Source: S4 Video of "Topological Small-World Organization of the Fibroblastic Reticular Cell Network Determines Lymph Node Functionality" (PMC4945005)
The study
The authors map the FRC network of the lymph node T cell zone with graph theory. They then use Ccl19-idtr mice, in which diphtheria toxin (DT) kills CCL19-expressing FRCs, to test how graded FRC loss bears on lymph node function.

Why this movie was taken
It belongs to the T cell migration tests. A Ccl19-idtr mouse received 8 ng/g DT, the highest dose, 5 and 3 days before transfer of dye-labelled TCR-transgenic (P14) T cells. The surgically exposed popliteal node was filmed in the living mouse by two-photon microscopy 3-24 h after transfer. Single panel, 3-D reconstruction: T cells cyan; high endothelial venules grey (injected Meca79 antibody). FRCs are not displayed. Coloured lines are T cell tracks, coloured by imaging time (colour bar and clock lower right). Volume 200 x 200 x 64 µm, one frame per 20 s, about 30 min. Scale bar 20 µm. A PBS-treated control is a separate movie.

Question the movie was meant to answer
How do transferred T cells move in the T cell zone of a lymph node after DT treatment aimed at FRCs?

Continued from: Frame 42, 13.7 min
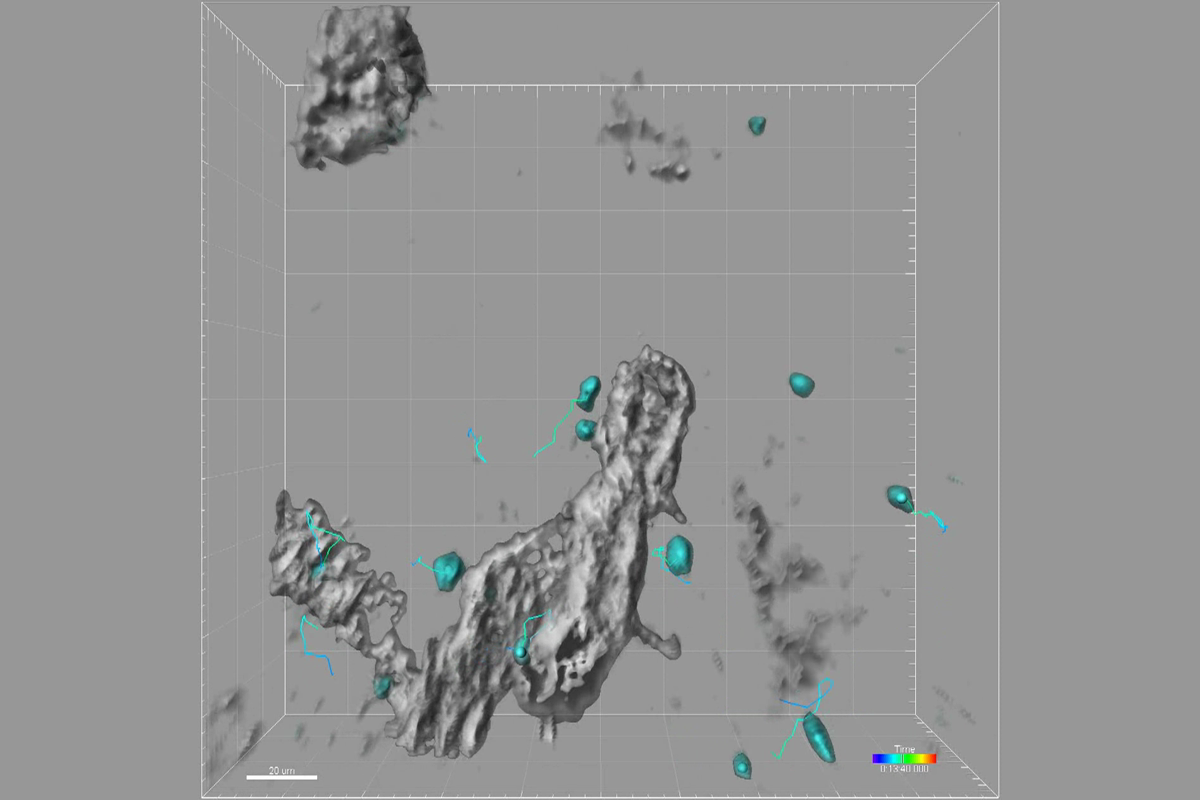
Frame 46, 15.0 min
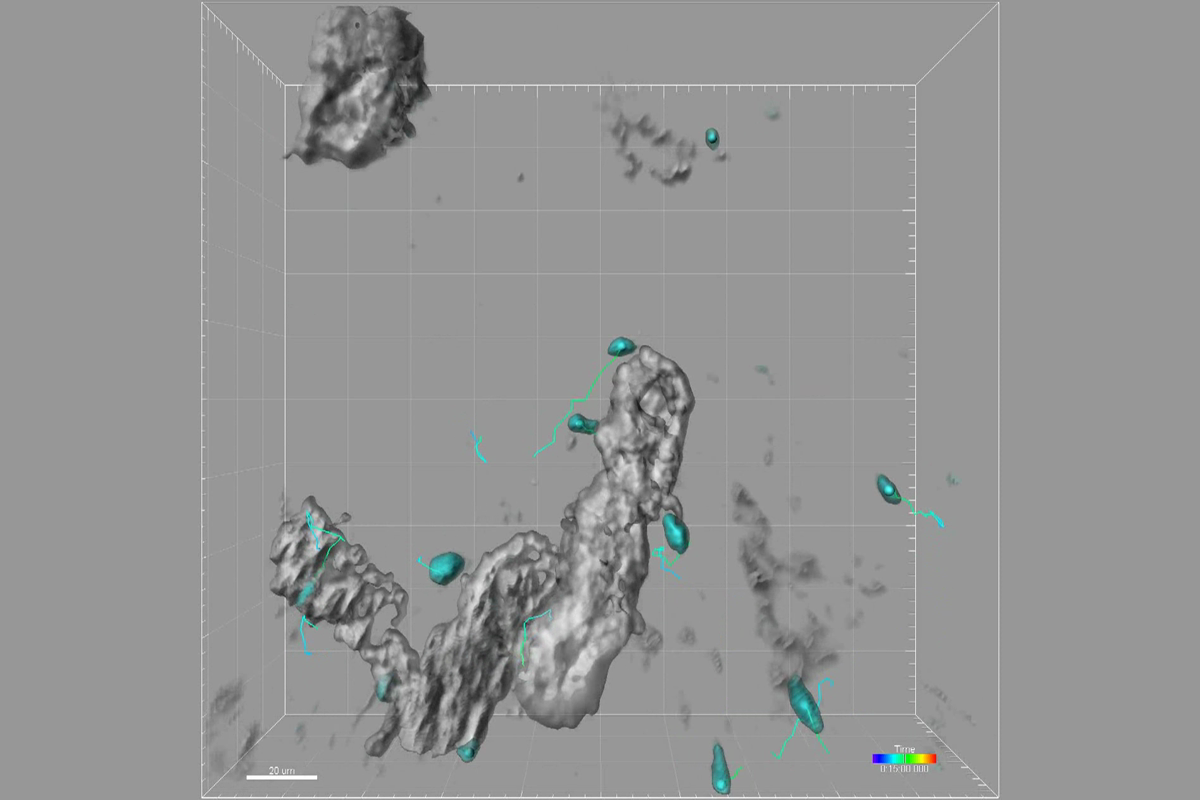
The T cells near the HEVs show the clearest crawling of this interval, so speed can still reach the intact-node range along some paths. The newcomer in open parenchyma keeps its heading, then rounds the upper tip of the central HEV, covering about 15 µm at 11–12 µm/min. Surviving perivascular stroma or chemokine may support it, though FRC coverage is unseen. The elongated cell below the right venule advances about 10 µm toward the vessel, and its neighbour stretches as it gains about 6 µm.

The small cell at the upper central HEV holds its place and stretches a narrow end toward the wall. A rear still anchored after exit would look like this, but so would a cell adhering from outside; crossing remains unproven.

The cell right of the central HEV turns back and lengthens against it, while the one between the left and central venules only reshapes. The cell over the central HEV shrinks and vanishes as the vessel's surface fills in there, so it may be hidden rather than gone.

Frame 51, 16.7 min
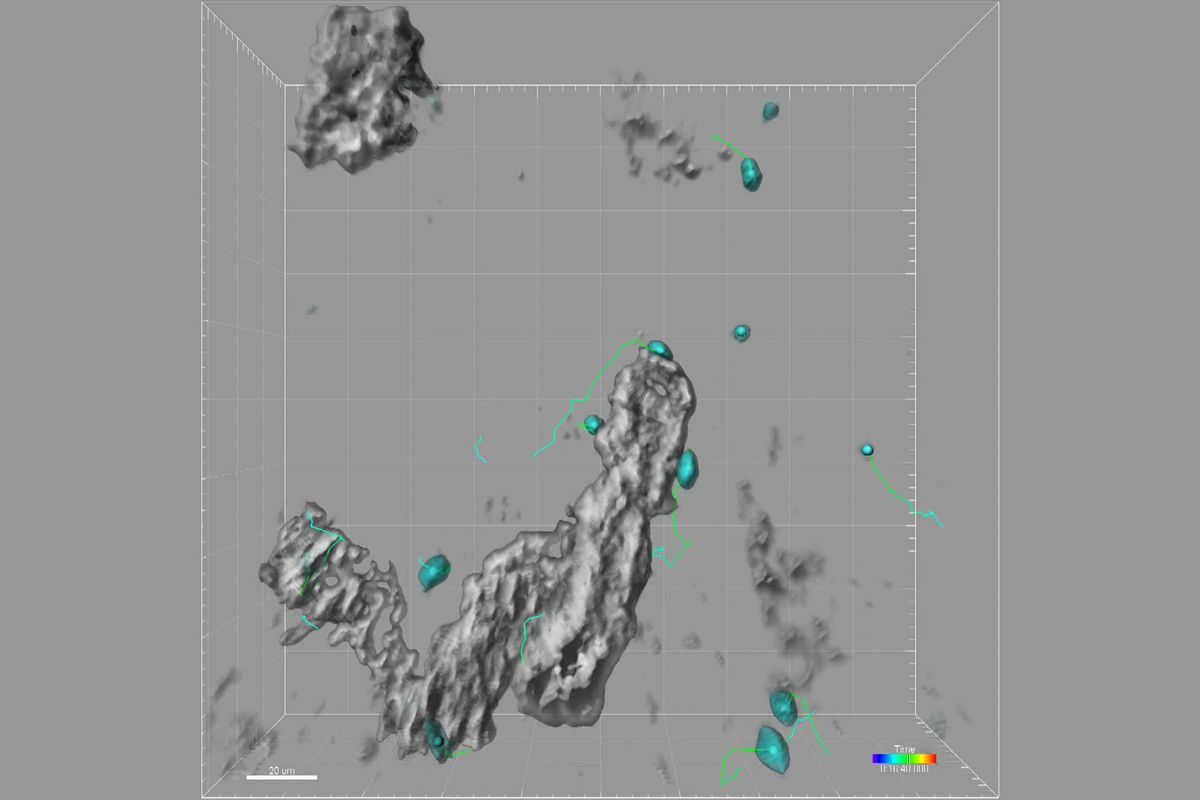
The T cells crawl faster here, and two of the clearest runs lie along HEVs. The cell right of the central HEV ends its back-and-forth and follows the vessel wall for about 19 µm at 11 µm/min. The cell at the upper tip stalls for 40 s, then flattens into two lobes and slides about 7 µm over the vessel. Surviving perivascular stroma or chemokine could guide both. In intact popliteal nodes, T cells also crawl in a channel between HEV endothelium and its FRC sheath (PMC9715433), but the projection cannot place either cell inside one.

Speed is not confined to vessel walls. Near the top, a cell becomes bilobed, then runs at about 14 µm/min for a minute. The right-edge cell covers about 13 µm of open parenchyma, vanishing and returning on the way, probably because it skims the depth limit. So some support or intrinsic motility remains away from HEVs too. By contrast, the cell between the left and central venules shifts only 3–4 µm.

The small cell at the upper central HEV retracts its narrow end and rounds up closer to the wall, which weakens the exit reading. Below the right venule, one cell turns sharply and nets about 16 µm, ending near its neighbour; contact is unproven in projection.

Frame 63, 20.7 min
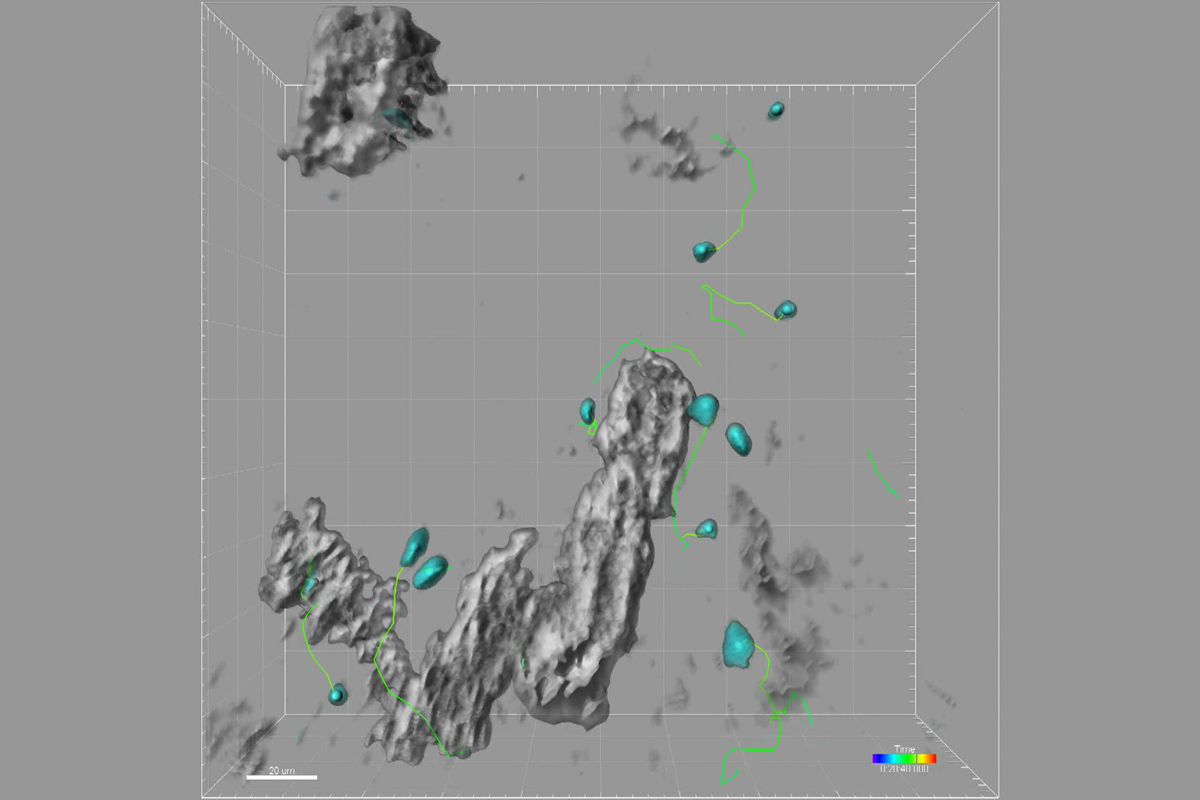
The T cells now make their longest runs so far, so DT has not abolished sustained crawling here. From the junction of the left and central venules, one cell follows the left venule's edge for nearly 60 µm, about 14 µm/min. It stops beside the long-stalled cell, which has barely moved. A shared dendritic cell or local substrate could hold cells there, but projection may place them together by chance.

Below the right venule, the cell that had turned toward its neighbour appears to slide past it. The two overlap for just under 2 min; then the larger crawls on about 15 µm while the other fades, probably out of depth. If they touched, the contact did not arrest it.

Speed does not guarantee exploration: above the central HEV, a small cell hairpins, crawling roughly 50 µm for about 15 µm of net gain. Near the top, another runs, stalls for over a minute, then restarts. Remaining patches of FRC or chemokine could produce this unevenness, as could ordinary turning and pausing.

A cell emerges from the left venule's outline and crawls about 25 µm away; it was probably hidden there, and HEV exit is not shown. The right-edge and upper-tip cells vanish, probably beyond the imaged depth. The right venule's surface returns for single frames, so its thinning is a rendering threshold, not loss of PNAd.

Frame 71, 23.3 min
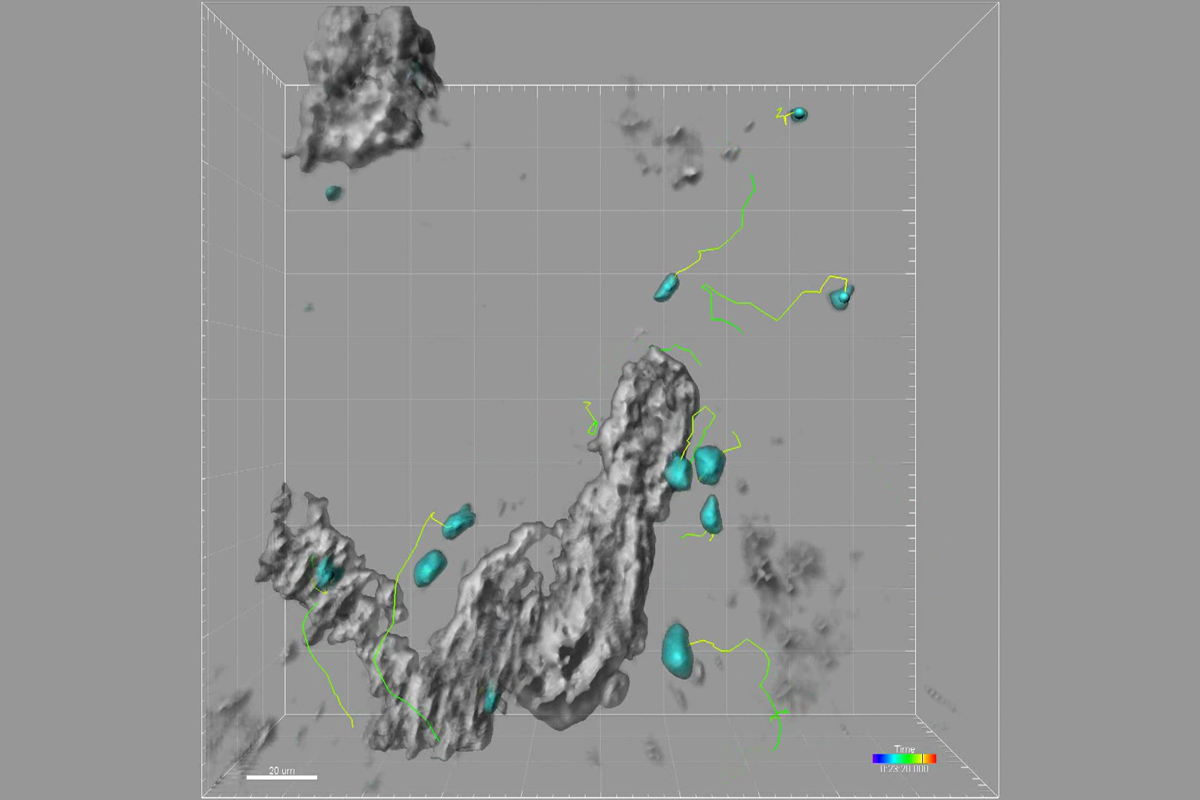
The T cells return to shorter, stop-and-turn crawling, and three gather beside the central HEV. One doubles back down the vessel wall for about 20 µm at 7–8 µm/min, retracing its earlier route. A second moves about 12 µm toward it, then stalls and broadens, while a third enlarges and elongates with little travel. Surviving perivascular stroma, chemokine or an unlabelled dendritic cell could hold them there, but so could chance, and contact is unproven in projection.

The long-distance runner beside the left venule advances about 12 µm, pauses for about 80 s, then broadens, turns sharply and gains about 9 µm on its new heading, so its motor persists while its direction does not. It leaves behind the neighbour that still barely moves. Toward the base of the central HEV, the large cell gains about 17 µm in uneven steps.

The cell that left the left venule's outline and the small one at the upper central HEV both shrink to specks and vanish, probably beyond the imaged depth, so any HEV exit stays unresolved.

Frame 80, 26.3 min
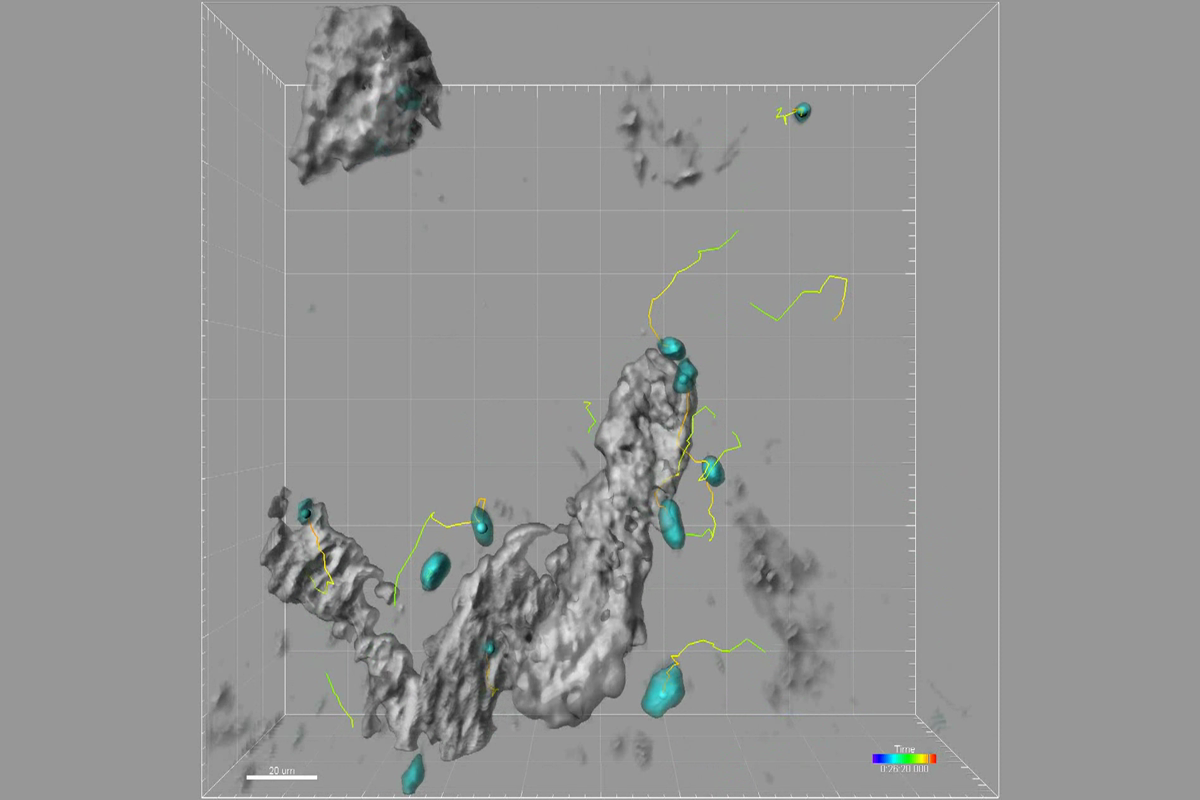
The T cells that had gathered beside the central HEV disperse within three minutes, so nothing held them there for long. One closes on its neighbour, then runs about 20 µm up the vessel wall at roughly 10 µm/min. The neighbour slides about 15 µm the other way, and the third crawls about 13 µm upward. This weakens the dendritic-cell arrest idea. Opposite headings on one vessel suggest a track without a dominant direction, as surviving perivascular stroma might provide.

A cell from above turns toward the vessel's upper tip, covering about 20 µm. It ends beside the climbing cell, though projection cannot prove contact. The cell over the left venule advances about 18 µm along it.

Away from the walls, the former long-distance runner makes a tight loop with little net gain, and its neighbour remains nearly stationary. Toward the central HEV's base, the large cell stalls for over a minute, then gains about 10 µm. The right-hand cell fades, probably leaving the imaged depth.

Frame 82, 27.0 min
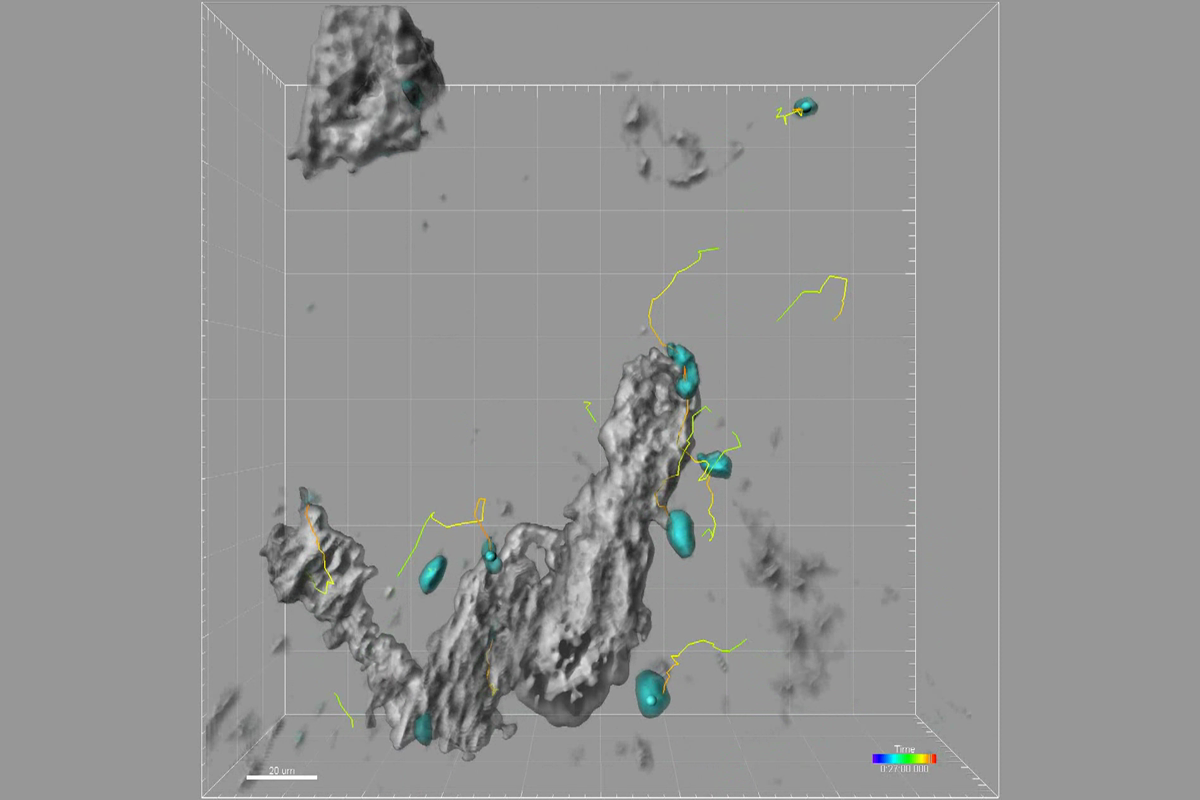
The T cells crawl unevenly over these 40 s, and the fastest again move beside HEVs. One cell approaches the joined base of the left and central venules and speeds up, covering about 13 µm, near 20 µm/min. The former long-distance runner leaves its loop and heads straight for the notch between the venules, about 9 µm at roughly 14 µm/min, so its looping was a brief loss of direction. Surviving perivascular stroma or chemokine may guide both, but neither is displayed. The neighbour beside it still holds its elongated shape without travelling.

At the central HEV's upper tip, the two cells draw together until their outlines merge. That could be contact or overlap in depth, since crowding on a shared path would look the same. Farther down the wall, one cell slides about 3–4 µm and another broadens almost in place, while the large cell rounds up as it gains a similar distance.

The cells over the left venule and over the venule junction fade as they move, probably behind the vessel surface or out of depth.

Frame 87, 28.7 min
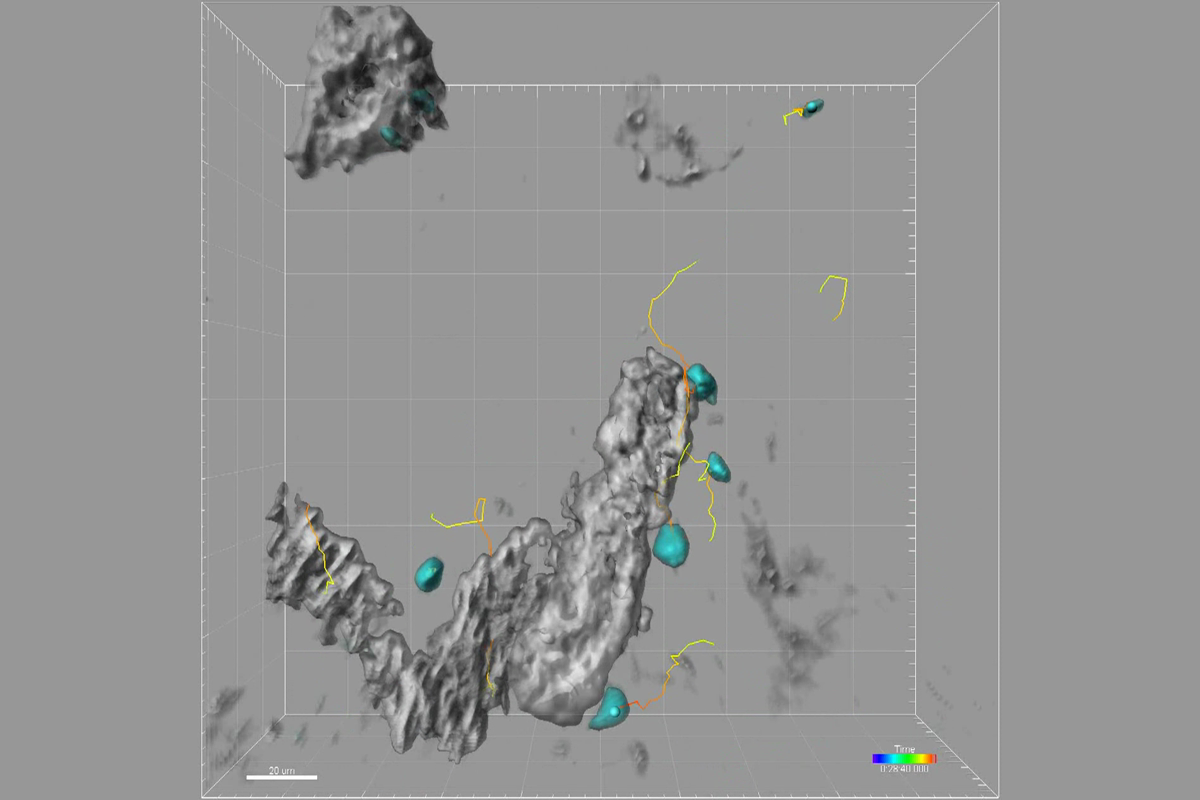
Most of the T cells are reshaping more than travelling, while two keep crawling along HEVs. The large cell starts slowly, then elongates as it speeds up to roughly 10 µm/min, gaining about 13 µm in all and reaching the central HEV's rounded base. Another continues from the venule junction along the left venule, about 14 µm in 40 s (near 20 µm/min), then disappears. That is a crawling speed, far too slow for blood flow, but projection cannot place it outside, behind or inside the vessel.

At the upper tip, two bodies show side by side before overlapping again. The pair stays together for the whole interval and shifts only a few micrometres, which makes contact or a shared niche likelier, though not proven. Farther down the wall, one cell rounds up over about 5 µm and another barely moves.

The former long-distance runner vanishes at the notch, probably hidden or out of depth, while its neighbour still holds its place. So slow and fast cells coexist within tens of micrometres, favouring local differences over uniform motor failure.

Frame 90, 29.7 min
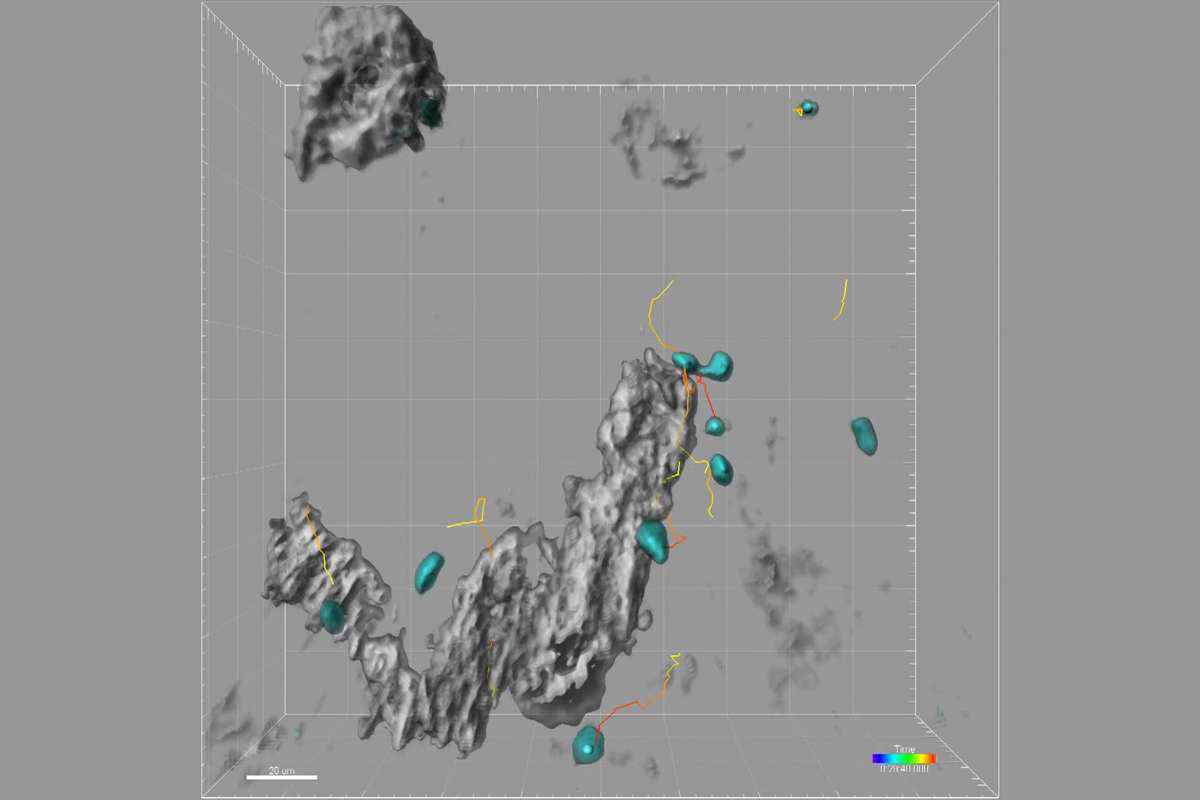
The T cells end the recording as they have behaved throughout, with crawling, reshaping and arrested cells only tens of micrometres apart. The large cell keeps its heading past the central HEV's base, about 12 µm in the minute, then rounds up as it slows. A cell lower on that HEV's wall elongates and slides about 5 µm closer to it, while the next one up and the long-stalled cell hold their places.

At the upper tip, a small body comes into view just beneath the clump, where its edge had bulged, and ends about 15 µm away. What remains stretches into two bodies joined by a narrow neck. Either one of the two cells has left and the other is dumbbell-shaped, or a third cell had been hidden behind them. The overlap had lasted about 3 min, so a brief encounter now looks likelier than stable binding.

Cells reappearing over the left venule and in right-hand parenchyma probably came from hidden depths. T cell motility persists after DT, but any slowing or loss of guidance must be judged against the PBS control, with surviving FRCs mapped.

